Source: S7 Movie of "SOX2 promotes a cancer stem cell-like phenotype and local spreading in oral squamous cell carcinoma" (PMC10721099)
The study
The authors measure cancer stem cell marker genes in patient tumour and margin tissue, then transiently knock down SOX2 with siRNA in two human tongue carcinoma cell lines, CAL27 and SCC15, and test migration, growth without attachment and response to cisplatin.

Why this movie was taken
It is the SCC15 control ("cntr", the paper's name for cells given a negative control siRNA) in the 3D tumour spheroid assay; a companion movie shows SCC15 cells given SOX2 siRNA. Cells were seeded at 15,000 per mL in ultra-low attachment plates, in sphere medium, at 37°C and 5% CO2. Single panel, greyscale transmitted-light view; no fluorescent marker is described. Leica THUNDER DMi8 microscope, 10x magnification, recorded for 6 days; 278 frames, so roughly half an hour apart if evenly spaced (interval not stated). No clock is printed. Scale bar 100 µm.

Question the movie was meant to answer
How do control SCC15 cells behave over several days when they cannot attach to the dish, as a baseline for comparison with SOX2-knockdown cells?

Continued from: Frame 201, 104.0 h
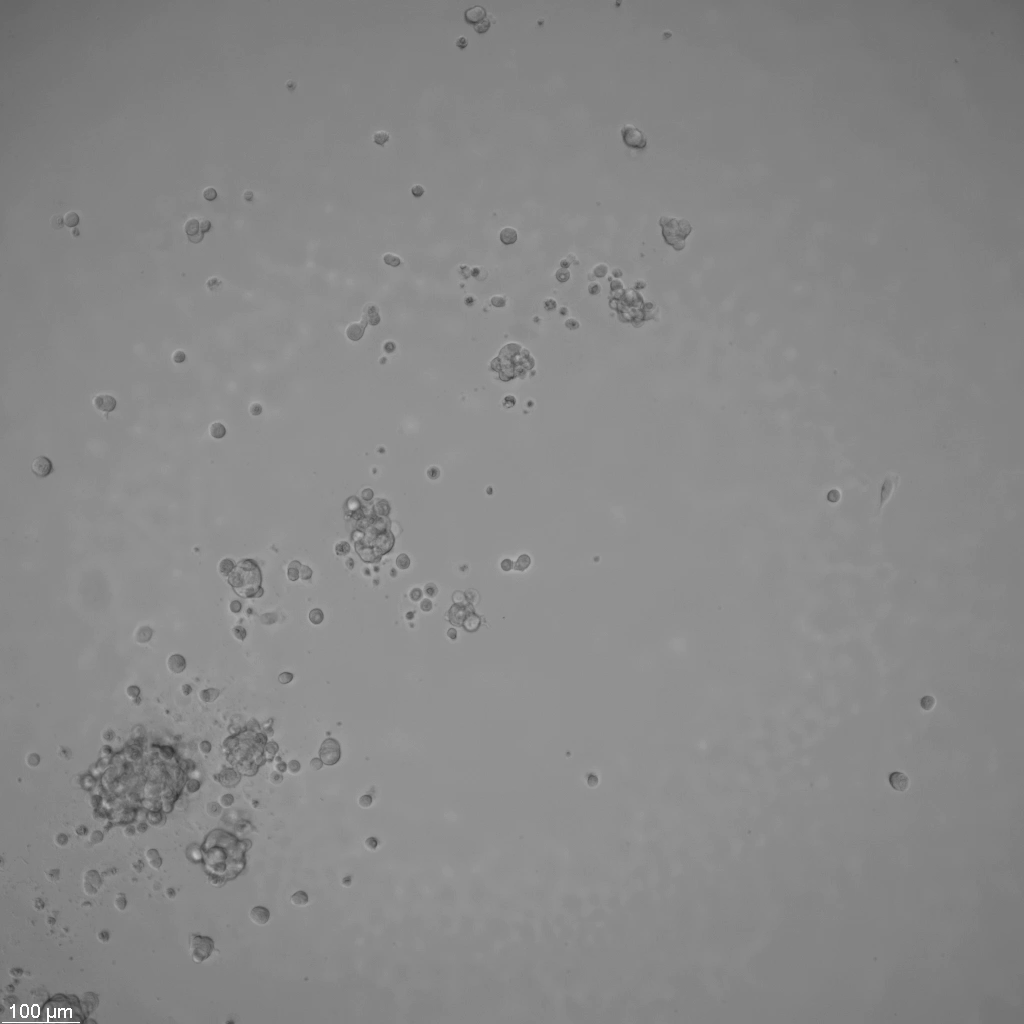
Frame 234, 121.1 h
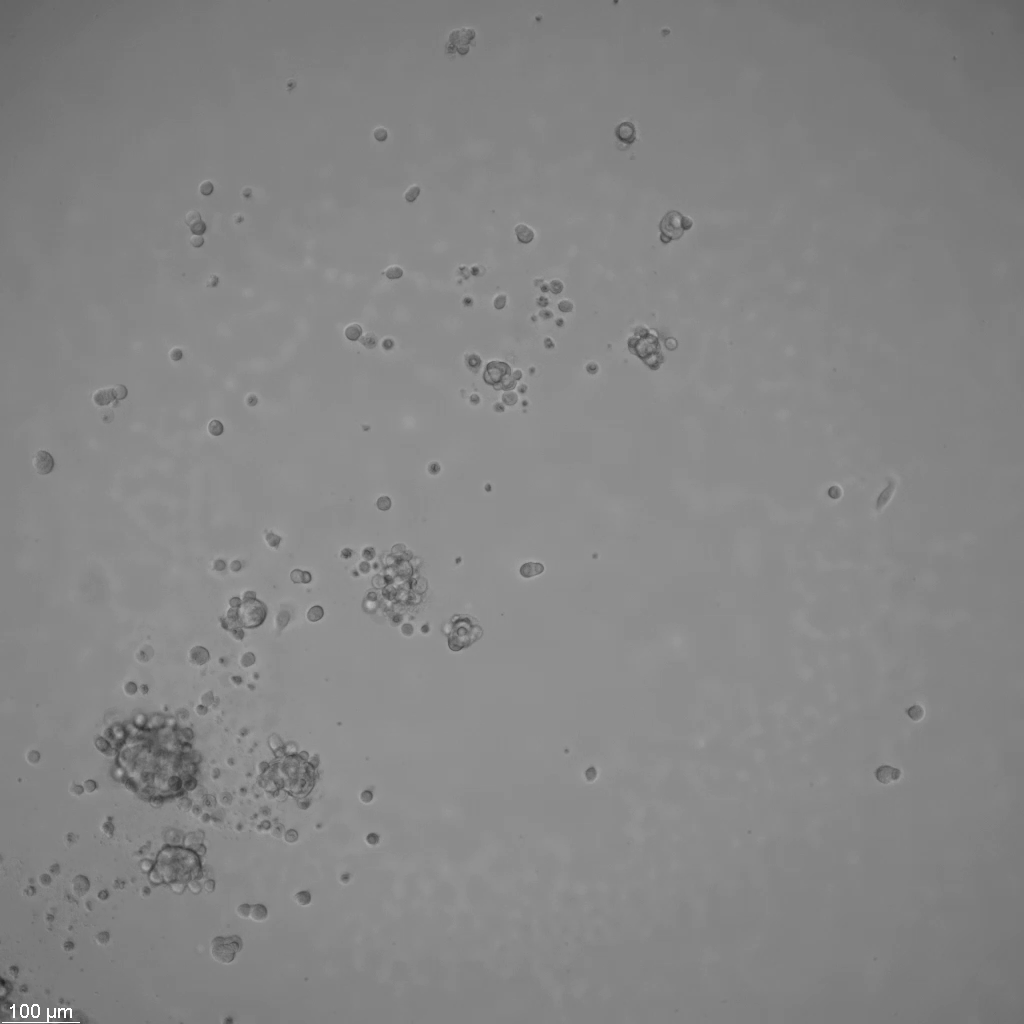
At five days SCC15 spheroids still touch readily but no longer always fuse. The big merged spheroid and the lower mid-sized one were in contact or overlapping from about 107 to 112 h, yet lay apart by 115.4 h, whereas earlier merges took only a few hours. A fringe of round, weakly adherent cells probably keeps the cohesive cores from joining; by 121.1 h the lower spheroid has such a fringe around most of a compact core. The merged core is still about 105 µm across, so this spheroid's core has not grown since fusion.

The uppermost large spheroid loosened furthest, into a heap of distinct, pale round bodies, and more small bodies lie between the big spheroids. Both suggest shedding and death, though neither proves it. Adhesion persists elsewhere: a loose pair of cells tightened into one two-lobed body.

The spindle cell kept its shape but barely moved, which fits anchorage but gives no further sign of the crawling I suggested; its round partner barely moved too, so staying put alone does not prove attachment.

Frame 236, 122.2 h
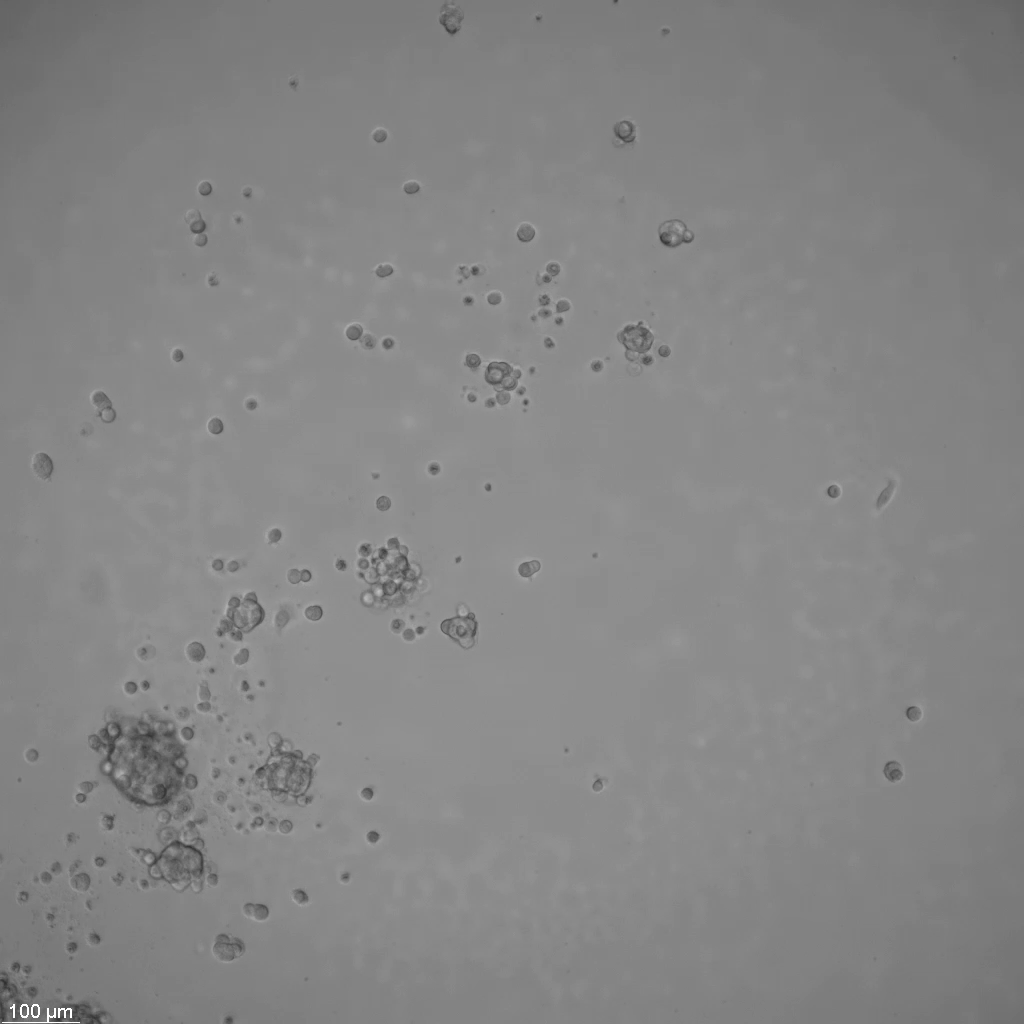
SCC15 spheroids still tighten their surfaces at five days. The lower spheroid, which had a fringe of distinct round cells around most of its core, now has a broader, angular body on which several of those cells sit as low lobes. The mid-sized spheroid beside the merged one gained a clearer, more continuous edge by 121.6 h and kept it. Cell-cell adhesion and cortical tension are probably drawing outer cells back in, though rotation contributes. At least part of the fringe is therefore less permanently excluded than I suggested at 121.1 h.

A small ragged cluster in the distant group also compacted by 121.6 h, leaving a few round cells beside it. The uppermost large spheroid remains a heap of pale bodies, so recovery is not general.

Pale round cells still lie between the merged and lower spheroids, which have not fused. The merged core stays about 105 µm across, and the spindle cell and its partner have not visibly changed.

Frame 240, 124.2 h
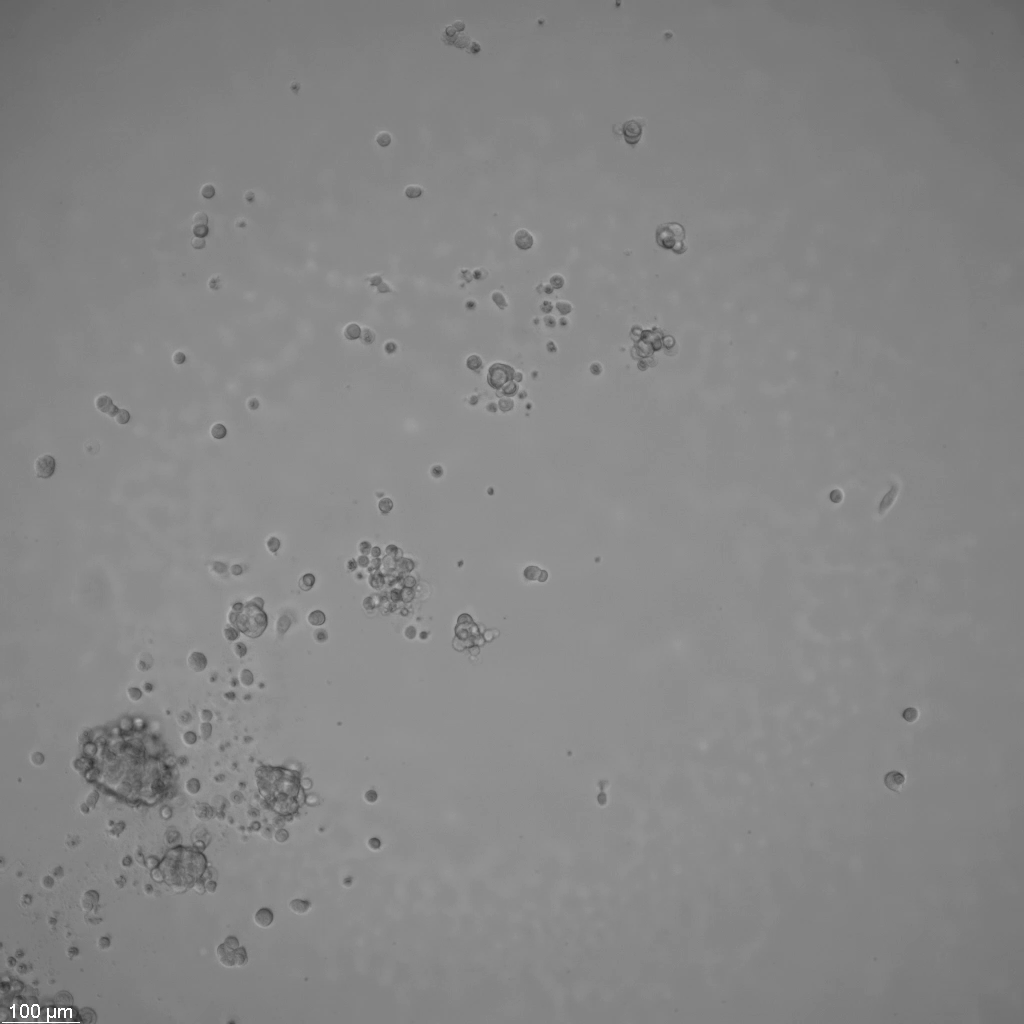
SCC15 clusters now diverge at their surfaces, with small ones loosening while larger spheroids keep or tighten joined cores. The small cluster below the uppermost large spheroid stayed triangular and compact until 122.7 h, then from 123.2 h put out pale, thin-walled bodies along one side, while its darker cells stayed joined. The distant cluster that compacted at 121.6 h became a heap of rounder bodies by 124.2 h, so that recovery was only temporary. Weakening cell-cell adhesion, lower cortical tension or blebbing in dying cells could each explain this; the first cluster's thin-walled bodies favour blebbing there. The uppermost large spheroid remains a heap of separate cells.

By contrast, the mid-sized spheroid beside the merged one kept a sharp, continuous edge while changing from angular to oval to blocky, so its core still behaves as joined tissue. The lower spheroid rounded up. The merged one drifted away from the mid-sized one and probably turned, with no clear growth.

An isolated oval cell became irregular and pointed, perhaps shrinking or fragmenting in death. Two doublets came to look more like single bodies, probably by turning or compacting. The spindle cell and its partner are unchanged.

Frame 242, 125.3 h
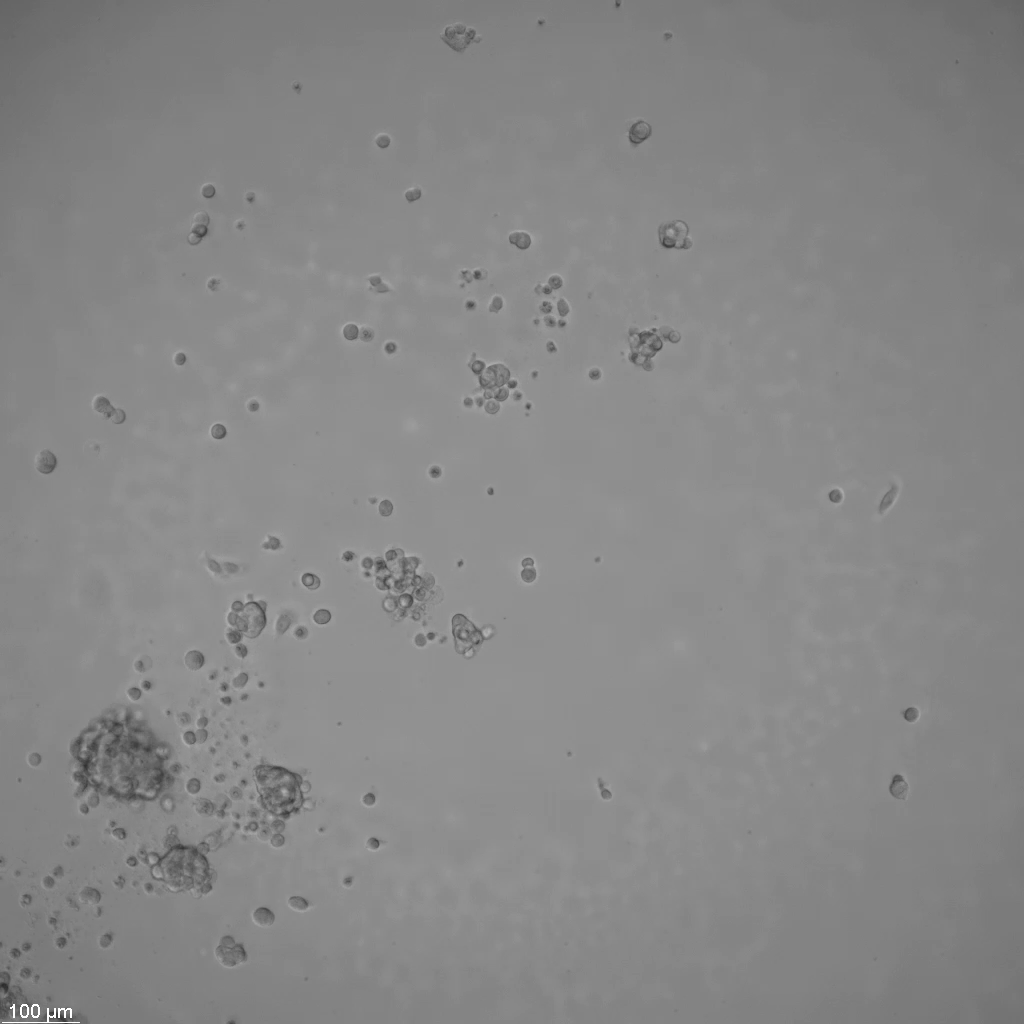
SCC15 cells in the small clusters pull back together, so the split I drew at 124.2 h between loosening small clusters and cohesive large ones was too firm. The cluster below the uppermost large spheroid, whose joined core carried pale lobes at 124.2 h, was partly smoothed by 124.8 h and is now a triangular body with a continuous edge and a few pale bodies outside. The distant heap also gained a more joined core. Recovery this quick fits retraction or loss of blebs and renewed cortical tension across surviving cell contacts better than irreversible disintegration, though rotation may contribute. The uppermost large spheroid remains a heap.

Among single cells, two near the mid-sized spheroids lengthened into tapered shapes, perhaps gaining local anchorage, while a round neighbour became ragged, consistent with blebbing or death. Two single-looking bodies are now doublets; division is possible, but turning or loosening of existing doublets is at least as likely.

The merged spheroid shows no clear growth, and the isolated spindle and its partner are unchanged.

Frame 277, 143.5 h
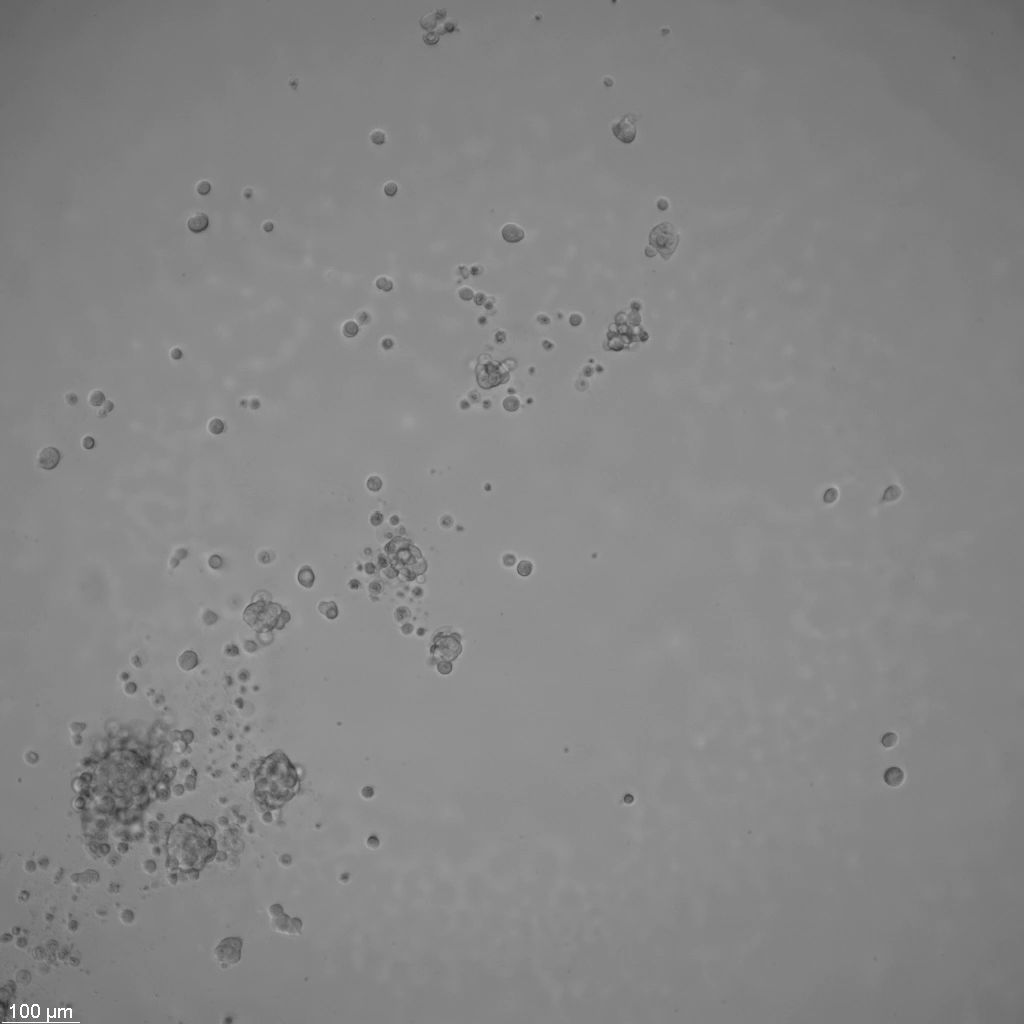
Near six days, SCC15 spheroids still hold joined cores but shed or fail to retain many outer cells. The merged spheroid stayed one body until 140.4 h. By 143.5 h it had shifted toward the lower spheroid, and its rim had spread into a blurred halo of round cells that reaches its neighbour without fusing. Weakening adhesion or death at the surface is likely, though turning and focus exaggerate the blur, and no net growth is evident. The lower and mid-sized spheroids keep continuous edges.

The uppermost large spheroid, a heap until about 137 h, re-formed a smaller compact core among loose cells by 143.5 h. My view that it was not recovering was too strong; its cohesive cells probably tightened together, leaving others out.

The isolated spindle cell kept its shape for most of the interval, then rounded into a teardrop with a short tail. This supports earlier anchorage, now being lost, although mitotic rounding or death could also shorten it.

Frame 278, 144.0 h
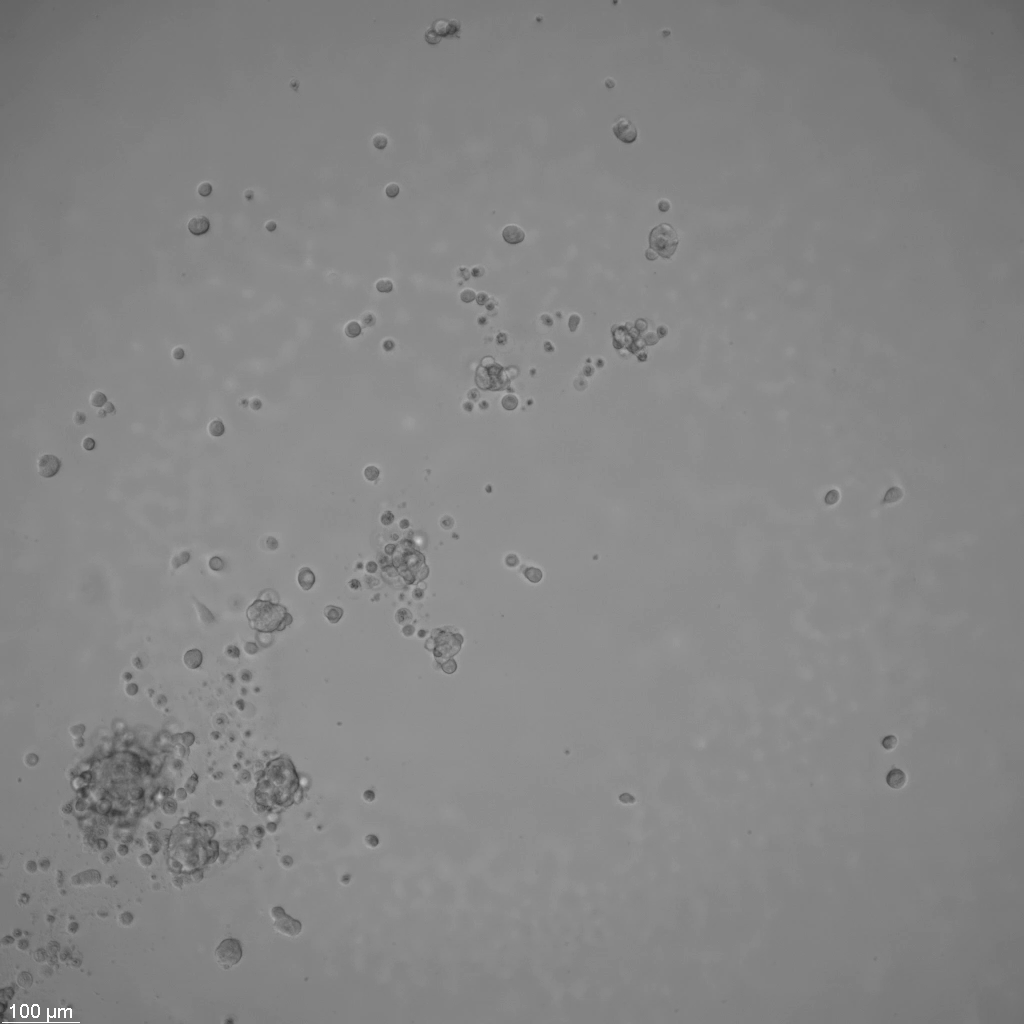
SCC15 cells end the movie still able to change shape and tighten their contacts. A pale oval cell beside the small smooth cluster became a tapered spindle with a long tail within half an hour, as fast as the isolated daughter cell's change at 92 h. It probably gained local anchorage, since a free cell with even cortical tension should stay round. Two isolated round cells also became teardrop-shaped or pointed, while the older spindle cell remains a teardrop.

Small aggregates diverge again: the lowest spheroid rounded, and the lobed body beside it merged its lobes into a smoother form, whereas the distant heap now has a smaller core with bodies spread around it.

The merged spheroid's core has a slightly clearer edge, about 105 µm across, so focus or turning added to the blur at 143.5 h, but loose round cells still surround it and reach toward its lower neighbour. Pale bodies beside the lower spheroid now string toward the mid-sized one without joining their cores. Six days of fusion, tightening and shedding thus maintain cohesive cores. The merged core has not grown since it formed, although isolated cells divided and covered area rose earlier, so slow growth is partly offset or masked by cell loss.

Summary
SCC15 carcinoma cells that cannot grip the dish grip each other instead. At 0 h round, unspread cells lie as singles and loose rafts. The rafts break into clumps by about 6 h, and by 18 h these are compact, smooth spheroids up to about 80 µm across. Cadherin adhesion and the actin cortex probably drive this; in mammary cell lines, spheroid formation needs E-cadherin and actin [PMC6361217]. Spheroids then fuse, capture drifting cells and tighten, often within hours, while outer cells repeatedly round up, flatten back or detach.

Some cells also proliferate: two isolated round cells divide, at 43–45 h and 48–51 h. Five spheroids widen by about 7–20% between one day and 62 h, partly through capture.

The two largest merge between 92 and 101 h into one body with a core of about 105–110 µm, roughly the sum of their volumes. Later contact with a neighbour brings no fusion, and by 121 h fringes of round cells and scattered small bodies suggest shedding and death. The uppermost large spheroid loosens into a heap, then re-forms a smaller core by 143.5 h. Cohesive cores persist to 144 h; the merged one does not grow further.

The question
The movie answers the question partly. Control SCC15 cells aggregate, compact into spheroids (0–18 h) and keep joined cores for six days (35.9, 65.5 and 144.0 h), enlarging most obviously by merging (92–101 h). Surfaces are unstable, with increasing loose cells and small bodies late (121.1 and 144.0 h). Many cells stay single.

Growth is slow but present. In the distant group, covered area rises about 1.6-fold between one day and 75 h, and division is followed frame by frame in isolated cells. How much comes from proliferation is unsettled, because loosening, swelling and capture also add area and cell loss subtracts it. Without viability, proliferation or SOX2 markers, the movie cannot show survival, stemness or knockdown efficiency. One drifting field is a limited baseline, and any SOX2 effect needs matched companion fields and replicates.

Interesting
1. Neighbouring spheroids switch between smooth and lobed states out of step, sometimes within half an hour (84–86 h, 122–125 h). Local changes in cortical tension or adhesion, or blebbing, could cause this. The switching is clear, its cause uncertain, since rotation contributes. Test with 3D imaging of myosin and E-cadherin reporters, plus blebbistatin.

2. Late contacts fail to fuse (107–115 h), although earlier merges took hours. A fringe of weakly adherent or dying cells might keep cores apart, or the cores might have stiffened. I am moderately sure fusion became less reliable, but the late evidence is essentially one pair. Test by pairing young and old spheroids, with and without gentle fringe removal, using caspase and viability dyes.

3. A few isolated cells become spindles despite the low-attachment surface, within half an hour (92.0–92.5 h; another at 144.0 h). The first is a daughter of the 48–51 h division, and its sister stays round. They may deposit matrix and gain anchorage, or shift toward a mesenchymal state. The shapes are clear, but anchorage is only probable. Test with fibronectin, paxillin and vimentin staining and integrin blocking.

